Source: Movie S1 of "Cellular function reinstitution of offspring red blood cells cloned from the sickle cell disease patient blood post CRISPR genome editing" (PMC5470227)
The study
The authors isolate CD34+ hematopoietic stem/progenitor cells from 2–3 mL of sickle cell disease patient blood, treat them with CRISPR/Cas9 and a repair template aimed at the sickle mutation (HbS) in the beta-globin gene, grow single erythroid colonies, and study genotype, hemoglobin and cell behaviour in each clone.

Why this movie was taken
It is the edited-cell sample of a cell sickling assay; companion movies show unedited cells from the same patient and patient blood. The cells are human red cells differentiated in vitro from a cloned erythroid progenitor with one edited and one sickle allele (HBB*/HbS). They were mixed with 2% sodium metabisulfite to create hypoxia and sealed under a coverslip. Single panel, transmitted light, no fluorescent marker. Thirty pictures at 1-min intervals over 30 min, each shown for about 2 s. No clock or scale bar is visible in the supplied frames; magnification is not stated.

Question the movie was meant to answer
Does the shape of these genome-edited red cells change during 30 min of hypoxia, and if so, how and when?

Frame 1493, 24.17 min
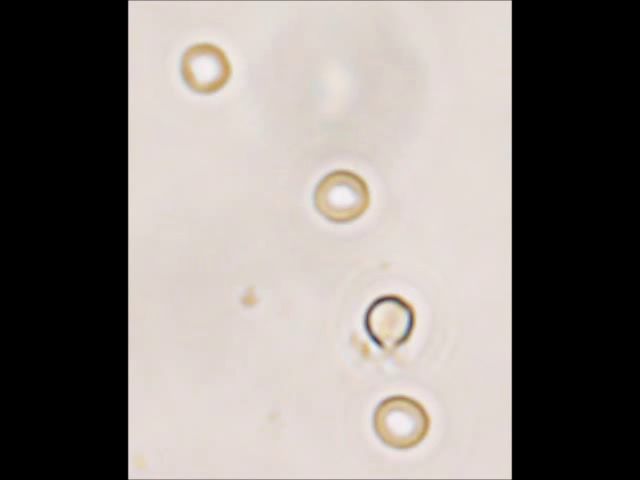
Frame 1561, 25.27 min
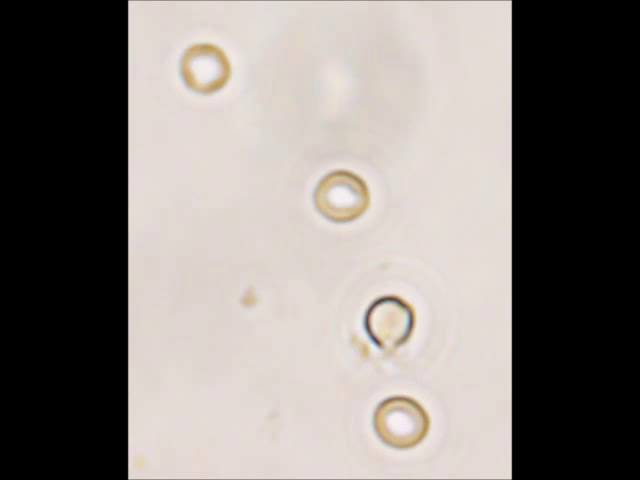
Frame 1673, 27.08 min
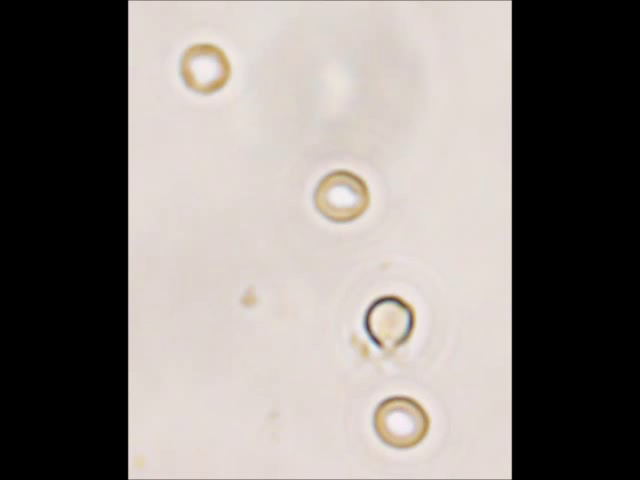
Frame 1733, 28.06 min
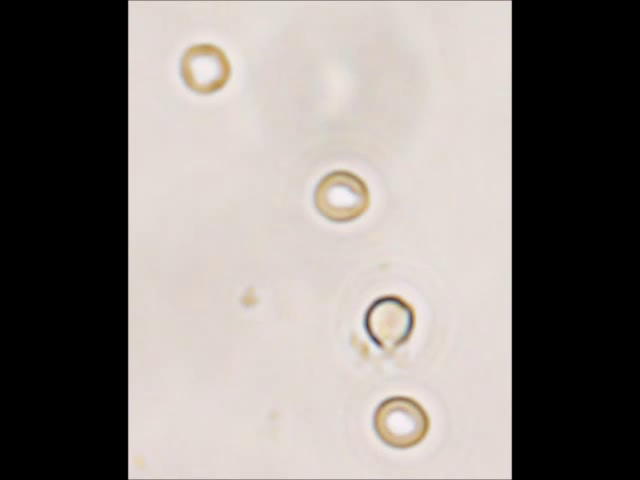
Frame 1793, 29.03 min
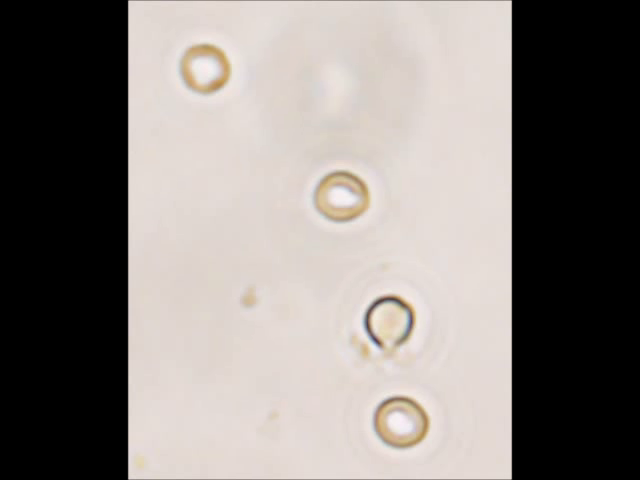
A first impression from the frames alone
Late folding of one unsickled edited cell: its dimple closes to a slit and its outline flattens. Seen: the middle cell is a round disc with a compact pale centre until about 24 min. A dark inner contour parallel to the rim then sharpens, the pale centre becomes a pointed slit, and the outline flattens (notes: about 0.96 at 24 min to 0.90 at the end). The last visible step falls just after 29 min, so the change had not clearly ended when filming stopped. Known: cupping or folding can give slit centres without HbS polymer, while HbS fibres nucleate independently in each cell and usually distort it quickly. Inference: this is either polymer-free cupping, folding or tilt, or a slow, weak polymer phenotype in a heterozygous cell. The second would mean that 'unsickled at 30 min' is partly a delay. The edge has no point, which favours folding.

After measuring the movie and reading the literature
Two edited cells slowly narrow their pale centres
Late in a 30-minute low-oxygen test, the pale centre of one round gene-edited red cell narrows to a slit, and that of a second cell narrows less; neither takes on a sickled shape, and tipping or folding of the discs is the likeliest but untested reason.

Polymer inside a sickling red cell usually distorts it abruptly. In the companion movies, three discs collapse within one picture interval: outline ratios fall from 0.935 to 0.682, 0.788 to 0.407 and 0.902 to 0.369 as the cells lengthen. Does the middle edited cell do a slow version of this near the end of its film?

The tests that would decide (z-stack, birefringence, reoxygenation, HbS-free cells in metabisulfite) cannot be run on these files. What follows on cause is inference.

The dimple really closes. Its aspect ratio goes from 0.70 +/- 0.03 to 0.52, with the largest late step at 29.1 min. Predicted from its neighbours, the last picture deviates by 9.1 SD, while earlier windows never exceed 5.1. The outline falls from 0.953 to 0.908, but at 3.6 SD this does not beat earlier windows, which reach 3.8, so the flattening is weaker evidence.

The first reader's frame needs changing. It is not one cell: the bottom disc narrows its dimple too (0.81 to 0.665), so 2 of 3 intact discs change, while the top one rounds slightly. It does not start after 24 min: the inner contour shows by about 17-22 min, and the dimple had already shrunk and reopened once. And the file holds only 26 distinct pictures, with one repeat inside the event.

The middle cell shortens on one axis, does not lengthen on the other, loses 8.5% of projected area and stays convex. A disc that tips, cups or folds would do this. An unsickled, unedited cell ends at the same outline ratio, 0.904, and its slit dimple opens with time. I put tilt, cupping or folding at about 75%.

Two results weaken this. The top disc does not follow, so a common tilt fails. And one small Movie S3 cell sickled with little elongation, so absence of elongation does not exclude polymer. Trait cells are known to sickle late, first at about 33 min in 0.1% metabisulfite, but within about 3 min at 0.3% (PMC11256192). This assay mixes equal volumes with a 2% stock, which argues against a delay. I leave polymer at 13%.

The source paper prints this field at 30 min, the narrowed centre visible but unmarked, and plots 0% sickled. Its supplement legends list no other sickling figure. What remains is slow dimple narrowing in two cells of one film. It does not overturn the paper's count and would need only a longer film to settle.

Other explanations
1. Slow or weak HbS polymer in HBB*/HbS cells, about 13%. FOR: the cells carry HbS; 15% of trait cells sickle by 30 min here (read off Fig. 4d); first trait-cell delay is 33.4 +/- 4.8 min at 0.1% metabisulfite; one sickling cell in Movie S3 deforms with little elongation. AGAINST: no point or concavity; contour builds over about 10 min; at 0.3% the trait delay is 2.8 min and at 0.4-0.5% near zero, while this assay mixes equal volumes with 2% stock (about 1% is my arithmetic). Untested.
2. Focus change or field motion alone, about 9%. FOR: areas covary, rims sharpen together and the field moves; the outline flattening is within placebo range (3.6 against 3.8), and the bottom cell's outline residual vanishes with a time trend. AGAINST: last dimple value is outside all placebo windows; top cell stays at AR 0.96.
3. Polymer-free shape or volume change caused by metabisulfite, pH or glass, about 3% as a separate cause. FOR: two discs change together. AGAINST: healthy cells keep a roundness peak at 0.9 in 0.3% metabisulfite for 30 min, though dimple shape was not measured. Untested here.
4. Splice or compression artefact: rejected; repeats are identical and cannot make a trend.

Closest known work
PMC11256192 (opened), the nearest: healthy, trait and disease blood in metabisulfite. Same: heterozygous HbS cells, glass chamber, 30 min, dose-dependent delay; late trait sickling is already known. Differs: natural blood, population roundness and shape classes, no single-cell dimple tracking in the parts read.
PMC3832362 (opened): in-vitro derived SS red cells with an antisickling gene, 30-min metabisulfite video; sickling scored as rapid change between frames; median time 8.5 min in controls; sideways and non-discoid cells treated as a confounder. Differs: not edited heterozygotes, no dimple closure in passages read.
PMC11008125 (opened): sickling kinetics of SS cells; nothing on dimple slits in passages read.
PMC5470227 (source, opened): prints the field, does not describe the change.
PMC6474605, PMC9132841 (abstracts only): disc-to-stomatocyte shapes exist without HbS.
LEFT AS NEW: only the slow dimple narrowing in 2 of 3 edited discs under metabisulfite, of unknown cause.

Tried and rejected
Splices or repeats as cause. Threshold dependence. Focus or drift as whole cause of the dimple closure; for the outline alone it could not be rejected, since placebo windows reach z 3.8 against 3.6. Start after 24 min. Uniqueness to one cell. My earlier wording that real sickling always elongates the cell: a small Movie S3 cell sickled with little elongation, so polymer was raised from 10% to 13%. Failed calls, results discarded: 19 and 37 (code errors; reruns 26 and 39), 31 (hole filling covered the frame; rerun 35). Searches for pinched or cupped cells, slide and bisulfite effects, and folding before sickling gave no direct match.

